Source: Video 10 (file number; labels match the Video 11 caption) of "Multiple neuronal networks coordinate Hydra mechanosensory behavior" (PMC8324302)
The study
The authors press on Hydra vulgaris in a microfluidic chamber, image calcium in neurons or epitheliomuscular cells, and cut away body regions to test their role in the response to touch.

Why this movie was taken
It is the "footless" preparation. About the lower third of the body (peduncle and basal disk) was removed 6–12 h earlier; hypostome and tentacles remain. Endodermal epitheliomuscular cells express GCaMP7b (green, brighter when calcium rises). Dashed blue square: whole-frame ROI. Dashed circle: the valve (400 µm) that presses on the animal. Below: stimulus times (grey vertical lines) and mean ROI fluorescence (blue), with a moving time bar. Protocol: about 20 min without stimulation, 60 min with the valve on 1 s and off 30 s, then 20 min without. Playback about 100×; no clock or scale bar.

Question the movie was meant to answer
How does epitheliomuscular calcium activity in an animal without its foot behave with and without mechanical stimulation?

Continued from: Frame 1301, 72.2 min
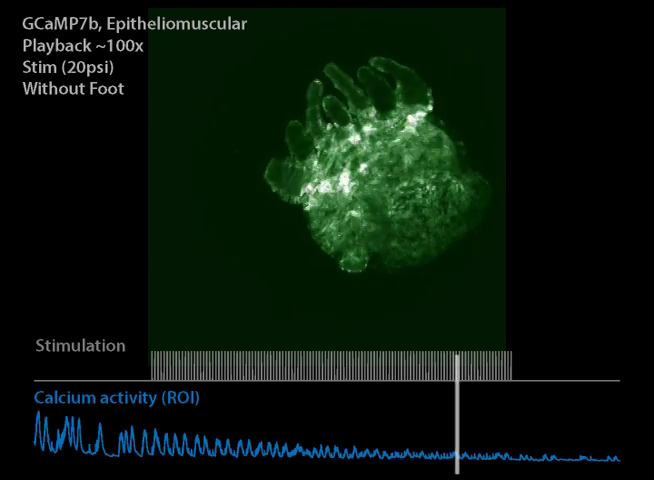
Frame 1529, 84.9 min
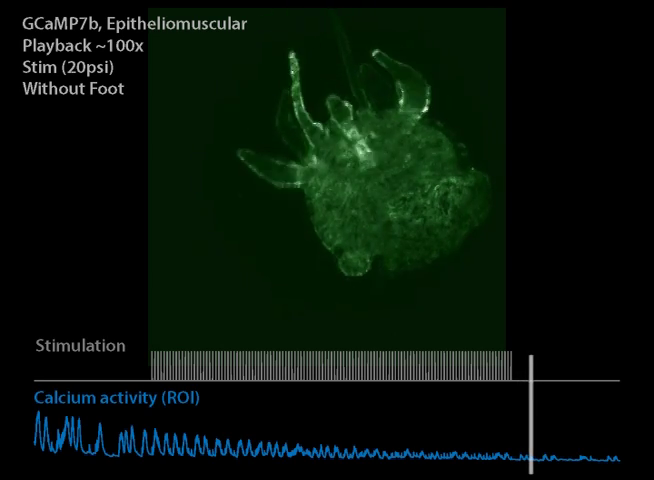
The presses end during this interval, yet the footless animal goes on contracting. Under the last presses it fires at 73.8, 76.2, 77.3, 79.1 and 80.7 min, each time most strongly in the oral column and tentacle bases; at 79.6-80.0 a patch of oral flank stays bright after the rest has cleared. The cut end does not respond, so drive remains weighted toward the head.

The last press falls at about 81.5 min. Column endoderm is quiet from 81.6 to 82.9 min, then two bursts follow without touch, at 83.3 and 84.2 min, with GCaMP7b again highest around the tentacle bases and upper column. The second begins from a spot on the oral flank at 83.8 and spreads through the oral column over about 25 seconds. Bursts this soon after the presses, and this closely spaced, show that the tissue does not need touch to fire.

At 84.9 min a streak of oral endoderm and several tentacles, including a long one, are bright while the column is dim, probably a local event that does not spread. The column stays rounded, perhaps from lasting muscle tone or altered gut pressure. The flank knob's rim re-brightens at 76.4 min, which argues against simple reporter loss.

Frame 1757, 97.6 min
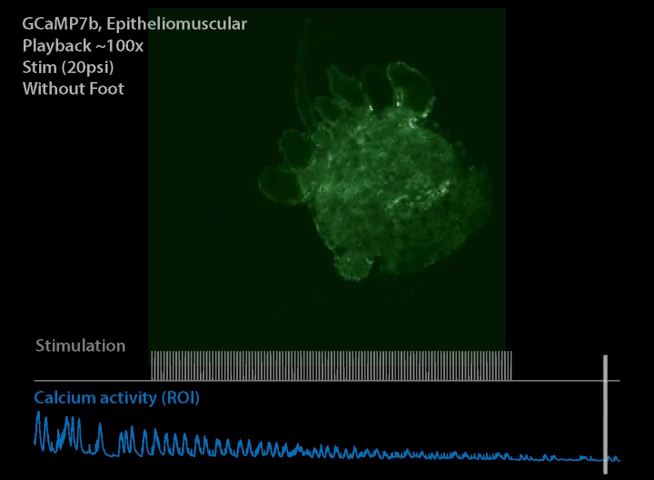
With the presses over, the footless animal continues irregular spontaneous activity. A burst at 87.3 min lights both oral flanks, and another at 88.9 spreads from the oral flank to the tentacle bases on both sides with a weaker rise in the column. About five minutes then pass before the next burst at 94.0 min, which again recruits the tentacle bases and the oral and middle column. This resembles the uneven timing before stimulation, and could mean that presses had shortened pauses; but a footless animal recorded without presses also develops long gaps this late, so time or condition alone may explain it.

During the pause activity stays local: one tentacle base lights at 90.0-90.2 min, a tentacle and adjoining oral endoderm at 91.3-91.6, and another base at 93.3, none lighting the column. Since the burst at 94.0 does spread, these local events probably reflect drive too weak to recruit the sheet rather than a general loss of coupling.

Several tentacles become short and swollen and stay so even when endodermal calcium is low. Trapped gut fluid inflating these hollow tentacles, or lasting tone in unlabelled ectodermal muscle, could explain this. The column also stays rounded.

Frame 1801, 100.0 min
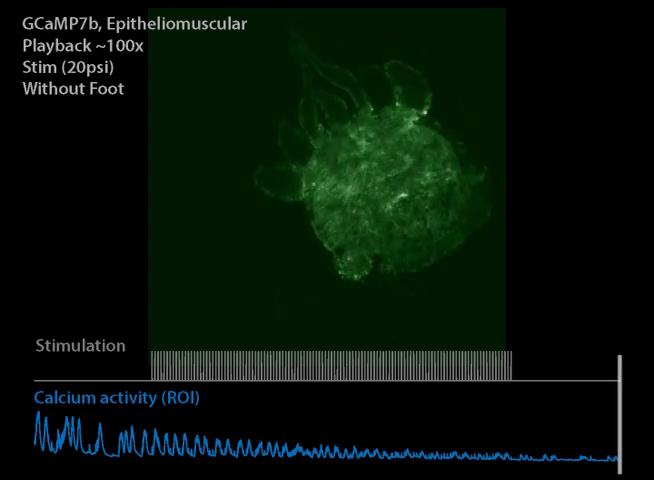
The footless animal ends the recording with two spontaneous contractions about 1.1 min apart, so close-spaced firing needs neither the presses nor the foot. That tempers my case for touch pacing: presses may shorten pauses, but the remaining tissue can reach that spacing unaided.

Small endodermal spots light at separate tentacle bases at 97.9-98.0 min. By 98.2 GCaMP7b saturates much of the oral and middle column as well as the tentacle bases, and by 98.4 it has cleared from most of the column while staying high around the head. The second event follows the same course: a modest rise at 99.1, strong signal through the oral and middle column at 99.3, and an oral remnant by 99.6. The two reach about equally far and the cut end stays dim in both. Activity therefore probably begins near the head, still spreads quickly through the column, and outlasts it orally, which argues against a general loss of coupling.

By 100.0 min endoderm is dim. Some tentacles I described as staying swollen are now long and thin, so their swelling was reversible; others remain inflated, and the column never re-extends.

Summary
In this footless Hydra, calcium in the endodermal epitheliomuscular cells reports contraction bursts, presumably driven by remaining hypostomal and body-column neurons and spread by gap junctions. Before the presses (0-20 min) the animal fired ten large spontaneous bursts in irregular clusters, separated by pauses of up to 3.6 min. The column shortened, sometimes before endodermal GCaMP7b rose strongly (4.1-5.3 min), probably through unlabelled ectodermal muscle. Calcium then cleared before slow, probably passive, re-extension (12.0, 17.3 min). Tentacles often contracted and recovered separately from the column.

Under presses (about 20-81.5 min) bursts at first became regular, about every 1.8 min and later 1.6, and the column stayed rounded between them. From about 60 min, bursts became less even and weighted toward the head (63.8, 72.0 min). After the presses seven more bursts came irregularly, the first pair at 83.3 and 84.2 and the last at 98.2 and 99.3 min. The column never re-extended. Trace peaks declined throughout; the unpressed footless animal declines too, so the presses are not needed to explain it, and bleaching is the likely cause.

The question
Partly answered. Without stimulation, the answer is clear: a footless animal starts and ends whole-body contractions, as the frames at 0.7, 5.8, 11.3 and 16.7 min show. With presses it keeps contracting, but not once per press: about 36 bursts against about 119 presses, and GCaMP7b fell by 21.6 min while presses continued.

Whether touch drives these bursts is not shown. The first press is followed within about half a minute by a burst (20.7 min), but that also fits the spontaneous rhythm. The rate rose only from about 0.5 to 0.6 bursts per minute. In the study's unpressed footless animal, the rate over the same middle hour was about 0.54, its median interval from 20 to 40 min was also 1.8 min, and it slowed equally after 81 min (seven bursts in each). Early regularity was greater with presses, which is suggestive at most. Sampling is too coarse to test timing against each press, and these are single animals. Imaging light may itself favour contraction, since blue light excites oral neurons early in bursts (PMC8144215).

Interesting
1. The cut end drops out of the bursts. It brightens with the column early (16.7, 20.7 min), more weakly each time, and from about 48 min it does not respond while the flank still does. The aboral tip of the unpressed footless animal also goes dark in bursts, so touch is not required. The pattern is fairly certain, the cause is not: lost coupling, thinning endoderm or reporter loss. A calcium-insensitive second marker and dye coupling across the wound would separate them.

2. Endoderm near the hypostome lights alone between bursts, as a ring at 39.6 min and as spots at 65.8, and sometimes a burst follows at once. Oral drive may recruit the body when strong enough, but the lead is not reliable. Imaging neurons and both muscle layers together, faster, would test this.

3. A knob protrudes from the aboral flank by 49.6 min and is still attached at 100.0. The pressed intact animal also extrudes a bright mass from about 43 min, and neither unpressed animal shows a comparable one, so pressing may herniate tissue. This is speculative. Tentacle swelling also occurs in the unpressed intact animal, so it is not specific to pressing or foot loss. More animals, injected dye and a stain for cell death would help.

